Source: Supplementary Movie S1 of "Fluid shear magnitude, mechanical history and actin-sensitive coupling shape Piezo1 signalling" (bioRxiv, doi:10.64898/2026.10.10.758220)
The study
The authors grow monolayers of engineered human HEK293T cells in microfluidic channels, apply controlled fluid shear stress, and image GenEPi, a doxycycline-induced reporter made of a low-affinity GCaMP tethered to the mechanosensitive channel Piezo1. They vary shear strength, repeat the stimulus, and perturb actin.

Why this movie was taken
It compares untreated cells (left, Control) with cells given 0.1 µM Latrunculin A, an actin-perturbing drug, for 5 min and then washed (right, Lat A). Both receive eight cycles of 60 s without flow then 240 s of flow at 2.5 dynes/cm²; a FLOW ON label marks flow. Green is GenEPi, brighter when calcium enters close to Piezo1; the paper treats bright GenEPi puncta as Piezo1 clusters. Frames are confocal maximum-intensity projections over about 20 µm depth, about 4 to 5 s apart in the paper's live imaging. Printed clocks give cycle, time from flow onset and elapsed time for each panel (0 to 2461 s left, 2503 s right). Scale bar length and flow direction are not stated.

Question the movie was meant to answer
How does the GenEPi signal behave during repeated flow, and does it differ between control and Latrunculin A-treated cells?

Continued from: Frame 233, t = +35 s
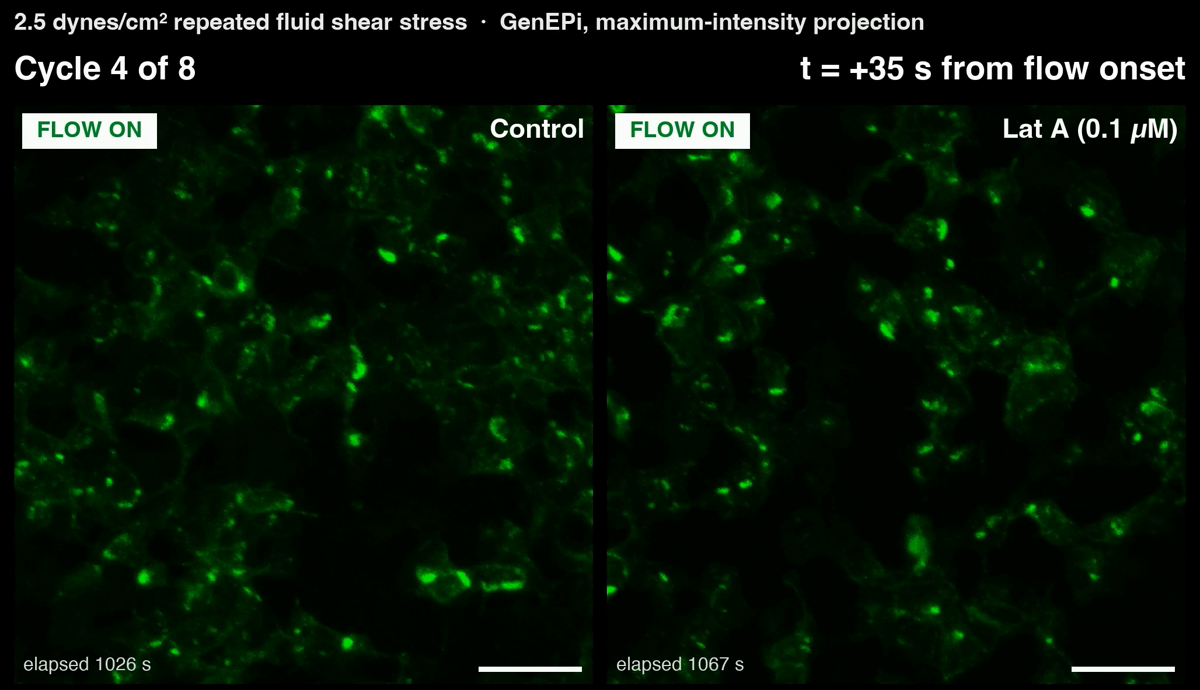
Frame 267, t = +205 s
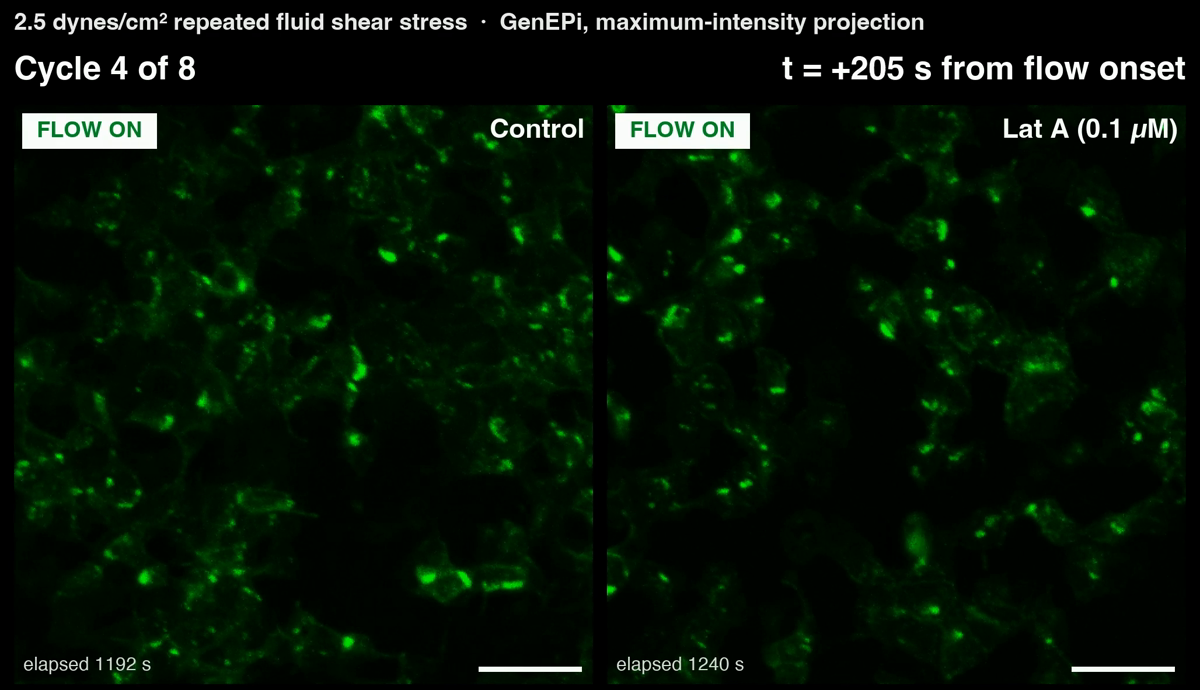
The control cells hold a weak, nearly steady state through almost three minutes of force. Puncta and border patches keep their places and brightness from 35 to 205 s, with at most slight dimming of faint cell outlines, so neither a delayed recovery nor a second decline like the third cycle's appears. Whatever lowered their response seems to have largely run its course, leaving calcium entry and clearance balanced at a lower level. Much of the remaining light may simply be dense reporter at baseline rather than open Piezo1; the next pause will show how much still depends on flow.

Continued imaging with so little loss also makes bleaching a poor explanation for the third-cycle fall, and favours a change in channel gating, cortex or calcium clearance.

The Latrunculin-treated cells stay flat too, with patches and membrane outlines fixed in place. Their rounded cell remains smeared and dim under drag, while its neighbours stay sharp.

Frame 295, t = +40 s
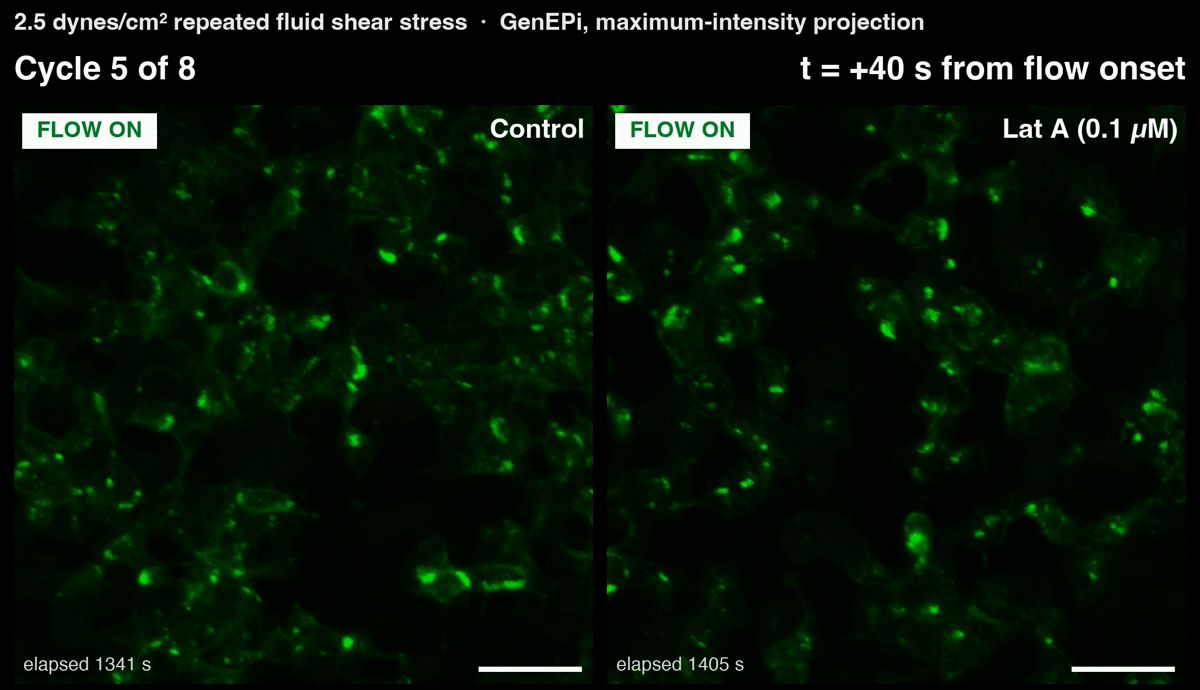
The control cells now depend little on force for the light they still emit, which answers the question left for this pause. When flow stops, faint outlines and some puncta dim only slightly, and renewed flow restores about 1% by 15 s, with no further gain by 40 s. Most of the remaining GenEPi signal is therefore probably reporter at baseline calcium, perhaps with some force-independent Piezo1 activity. Another minute of rest has again failed to restore the early response, which fits slow desensitization or cortical shielding better than ordinary inactivation. The main puncta stay in place, so loss of clusters is not the visible cause. The monolayer still shifts very slightly one way when flow stops and back when it returns, as it did in earlier cycles, so complete failure of flow delivery is an unlikely reason for the weak response.

The Latrunculin-treated cells again brighten a few percent at rest and lose it within 15 s of flow, so they too still experience the force without raising calcium visibly. Their rounded cell is compact and bright in the first frame of the pause, after a break of about 37 s in recording, then dims slowly. Because it did not recover in the previous, unbroken pause, its return may owe more to restarting the recording, perhaps with a refocus, than to release of drag.

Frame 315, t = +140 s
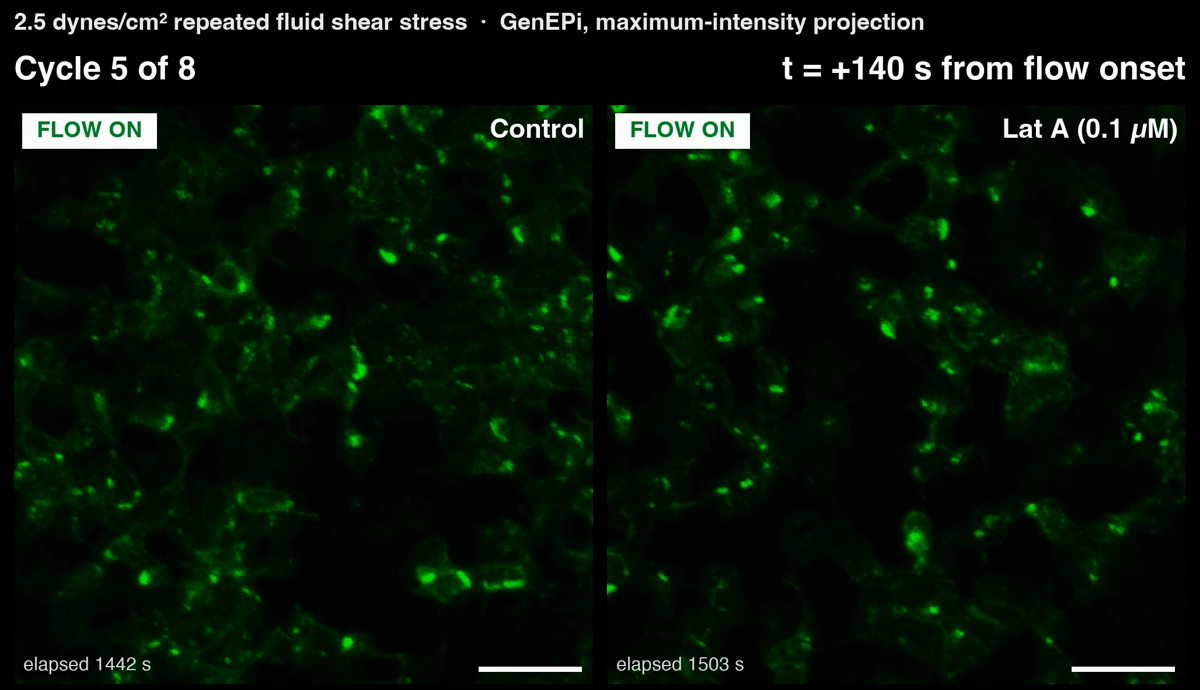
The control cells change little between 40 and 140 s of flow: puncta and border patches keep their places and nearly the same brightness, with at most slight dimming of faint outlines. As in the fourth cycle, no delayed calcium rise appears, so continued force is not slowly recruiting more Piezo1 activity. This steadiness fits mostly baseline reporter fluorescence, although balanced low-level entry and clearance would look the same.

The Latrunculin-treated cells also stay flat, and only their rounded cell dims a little further under drag. In other cells, actin often begins to reassemble within minutes to an hour of latrunculin washout. About 25 min into imaging, some cortex may therefore have recovered, yet no flow response has emerged. That does not separate lasting actin damage from an unresponsive monolayer, because actin is not imaged and even the untreated cells now respond weakly. The early cycles remain the more informative comparison.

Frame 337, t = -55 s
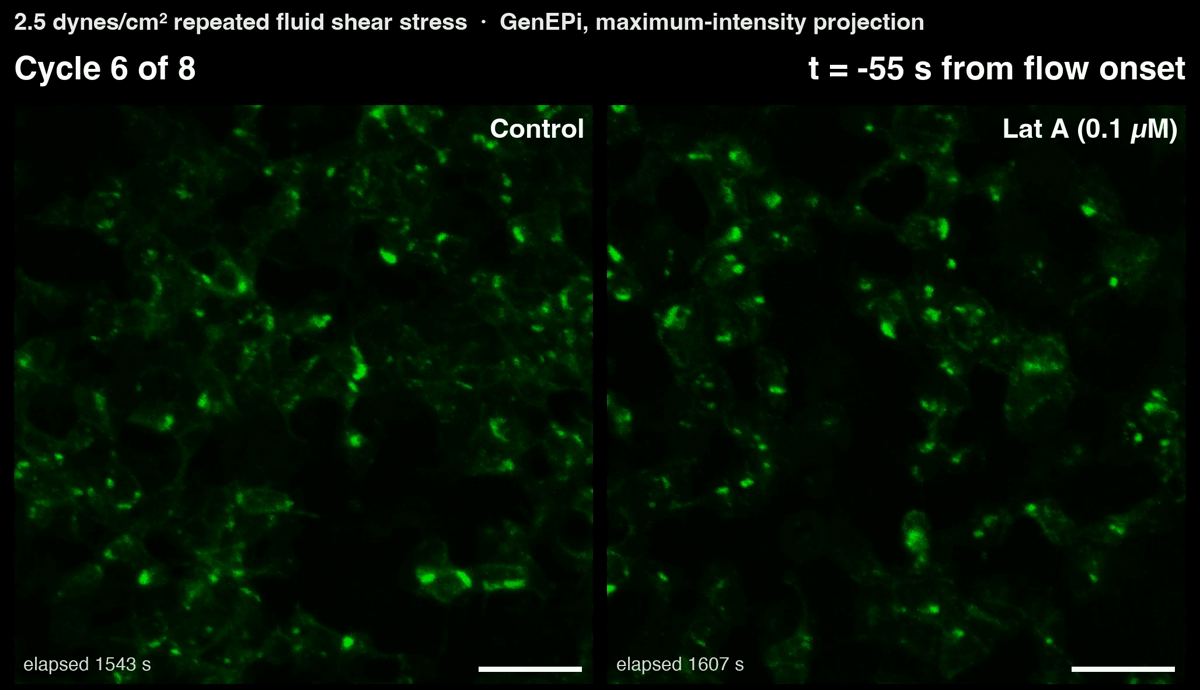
The control cells finish the fifth flow period without a delayed response or further clear decline, and they lose almost nothing in the first seconds after force stops. Puncta, border patches and faint outlines stay in place at nearly constant brightness from 140 to 230 s of flow, and still look much the same about 5 s into the pause. If many Piezo1 channels had been holding local calcium high, their closure should have begun dimming the reporter within seconds. This fits mostly baseline GenEPi light, but dimming in earlier pauses continued for tens of seconds, so a slow force-dependent part could still fall.

The Latrunculin-treated neighbours are equally steady. Their rounded cell dims slightly more late in flow and has not regained its bright body. In the earlier pauses where it looked restored at once, the recording had first been interrupted for about half a minute or more; here it runs on without a break. Whatever restores this cell is therefore not immediate elastic return on release of drag, and its brightness says little about channel gating.

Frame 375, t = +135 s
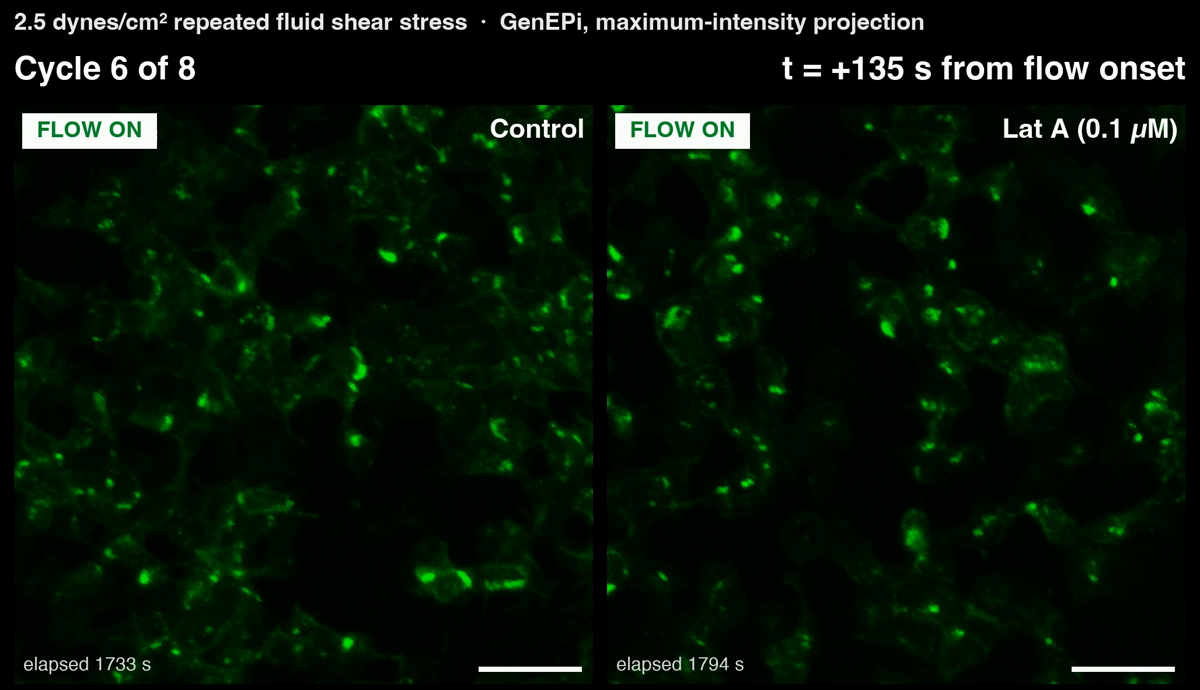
The control cells stay in their weakly responsive state, with the sixth flow period adding almost nothing to GenEPi. The slow fall I left open for this pause proves small: faint outlines dim only slightly by 25 s before flow, then recover slightly during early flow. Puncta and border patches hold their places and nearly constant brightness from 40 to 135 s, so only a small remainder of the signal still seems to follow force.

A low-affinity sensor reports calcium best where it is concentrated near an open pore, so sparse or brief Piezo1 openings could continue below detection. This state therefore shows a loss of detectable influx, not proof that every channel is silent.

The Latrunculin-treated cells brighten by about 5% through the pause and lose most of that within 20 s of flow, with no late flow response afterward. Their rounded cell does not recover through the whole pause, so a minute without drag is not enough to restore it. Neither monolayer now shows a clear calcium rise under flow, but not necessarily for the same reason: the control lost a response it once had, whereas the treated cells never showed a clear one.

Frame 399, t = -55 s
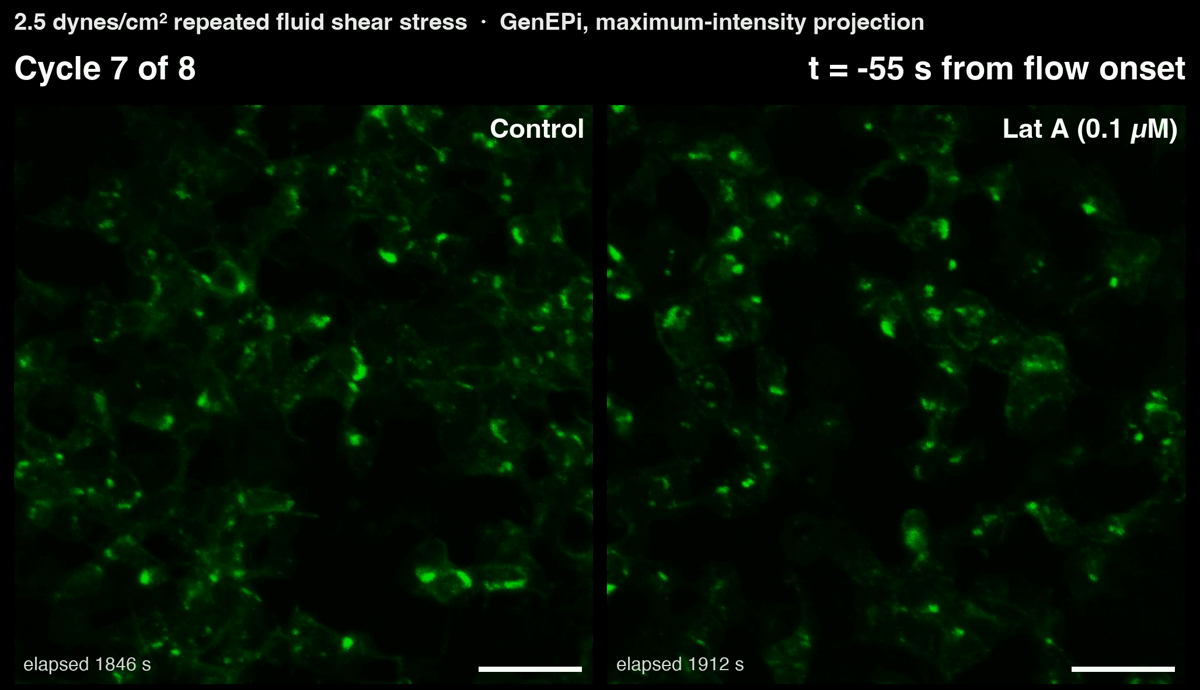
The control cells end the sixth flow period as they began it, with little detectable force-dependent calcium entry. Their puncta and border patches hold position and brightness from 135 to 235 s of flow, and about 11 s later, with flow off, only the faint outlines and diffuse signal look slightly dimmer. A small flow-dependent part may therefore persist, but most of the light still fits reporter at baseline calcium.

The Latrunculin-treated cells are also steady under flow. Within about 15 s of flow ending, several upper patches and faint membrane outlines start to become clearer, as in earlier pauses and opposite to what closing Piezo1 channels should produce. Either these cells spring back as drag is released, or the falling pressure in the channel shifts the monolayer slightly, bringing more membrane into the imaged depth; a real calcium rise at rest cannot be excluded. Displacement therefore seems to affect more than the rounded cell, and the treated monolayer's flatness may hide small responses. The rest of the pause will show how far this change goes.

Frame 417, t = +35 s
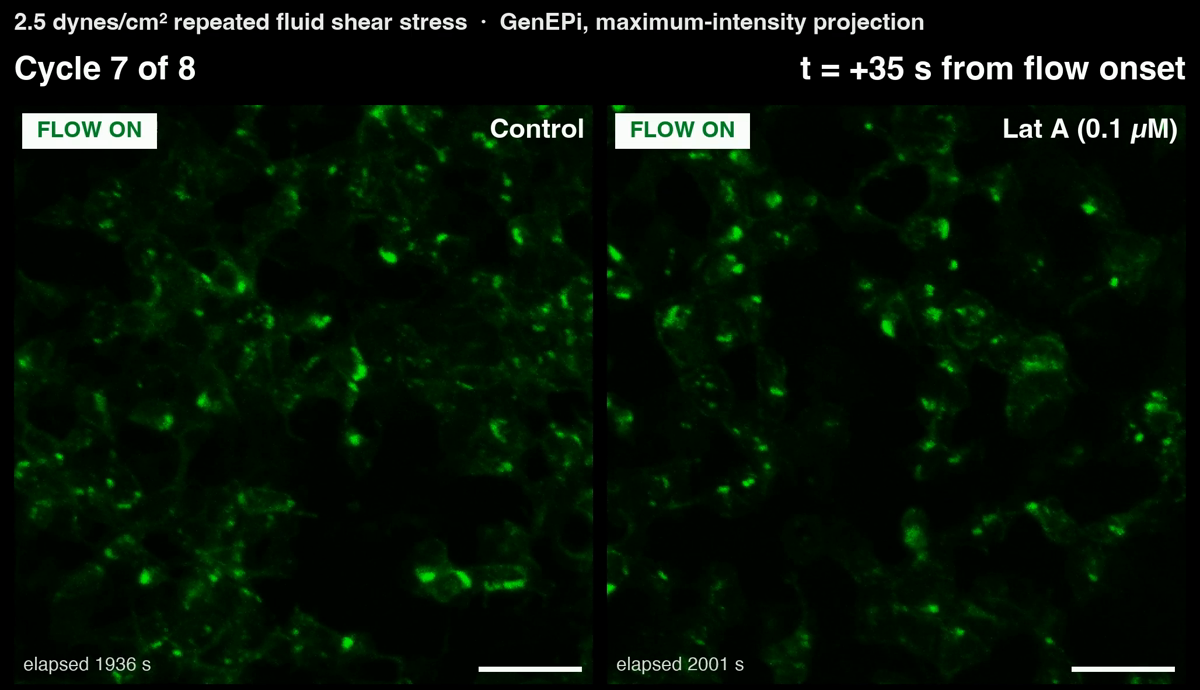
The control cells again show almost no force-dependent calcium entry. Their faint outlines dim at most slightly through the pause, and the return of flow restores little or nothing by 35 s, while the main puncta keep their places and brightness. A seventh onset without the early rise, after another minute of rest, supports a slow loss of responsiveness, although sparse Piezo1 openings could still go undetected.

The Latrunculin-treated cells answer the question left for this pause. Their patches and membrane outlines keep brightening gradually through the rest, by 3 to 4% in all, and lose it within about 15 s of flow returning; the upper cells change most, the lower ones less. Repeated reversal with force fits a small displacement of the cells or focal plane better than a one-off calcium event. Calcium falling under flow remains possible, but it is not what opening Piezo1 should cause. A shift this small could hide a weak response, but not one like the early control rise of nearly half.

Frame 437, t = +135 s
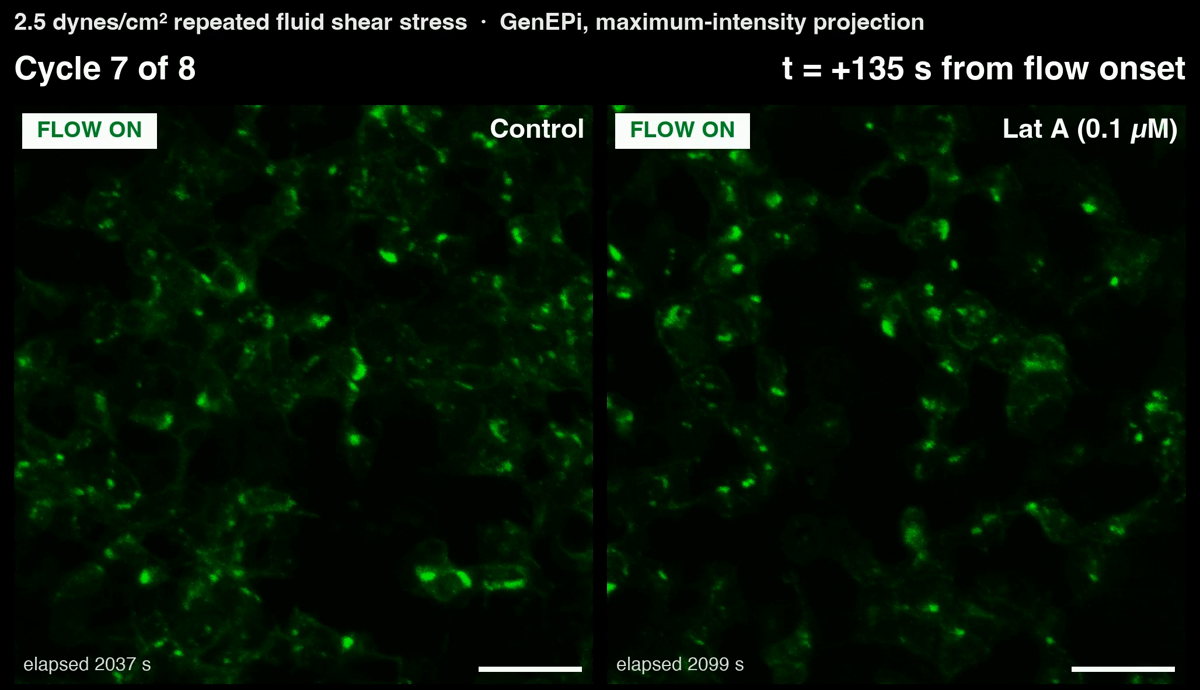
The control cells pass through the middle of the seventh flow period with no delayed calcium rise. Puncta, border patches and faint outlines keep their places and nearly the same brightness from 35 to 135 s, so continued force is not visibly recruiting Piezo1 activity that its onset failed to trigger. Mostly baseline reporter light remains the simplest reading, with low or brief channel opening possible below this sensor's detection.

The Latrunculin-treated cells are also steady. Their upper patches and membrane outlines, which looked slightly fainter when flow returned, do not fade further. If drag displaced those cells, they must have reached a new balance within about 35 s, so ongoing movement is unlikely to be hiding a slow calcium rise now. Only the rounded cell keeps dimming modestly, as expected of a loosely attached cell that yields more slowly than its anchored neighbours.

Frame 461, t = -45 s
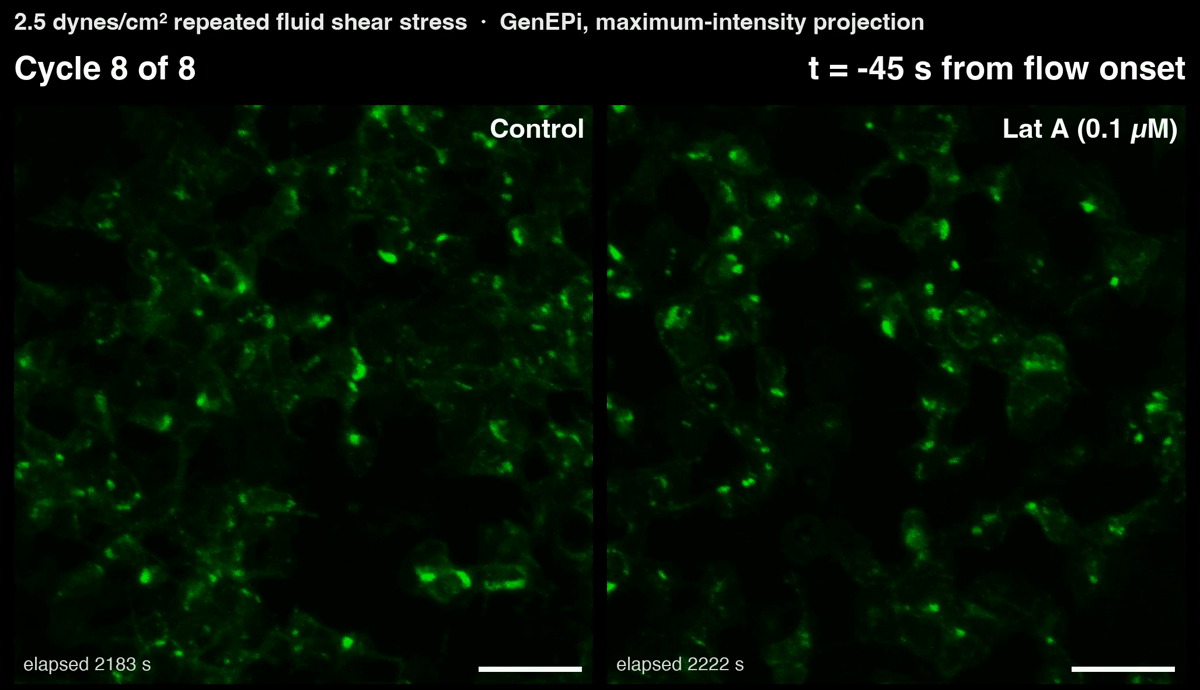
The control cells finish the seventh flow period without a late calcium rise, then lose very little when force stops. Their puncta, border patches and faint outlines stay nearly constant from 135 to 235 s, and by 45 s before the next flow only the diffuse signal and faintest outlines look slightly dimmer. A small flow-dependent calcium entry through Piezo1 may therefore remain on top of mostly baseline reporter light. The control's elapsed clock advances about 25 s more than its cycle clock here, so this small fall cannot be timed.

The Latrunculin-treated cells stay flat under flow, but at rest several upper patches and membrane outlines start to become clearer again, and some faint rims elsewhere emerge. This repeats the earlier pauses, so it tracks force release rather than a chance calcium event. A small displacement remains the likelier cause, either recoil of cells pressed or tilted by drag or a slight change of focus as pressure in the channel falls. The rounded cell shows no recovery at all, unlike its neighbours, so release of drag does not explain its earlier returns.

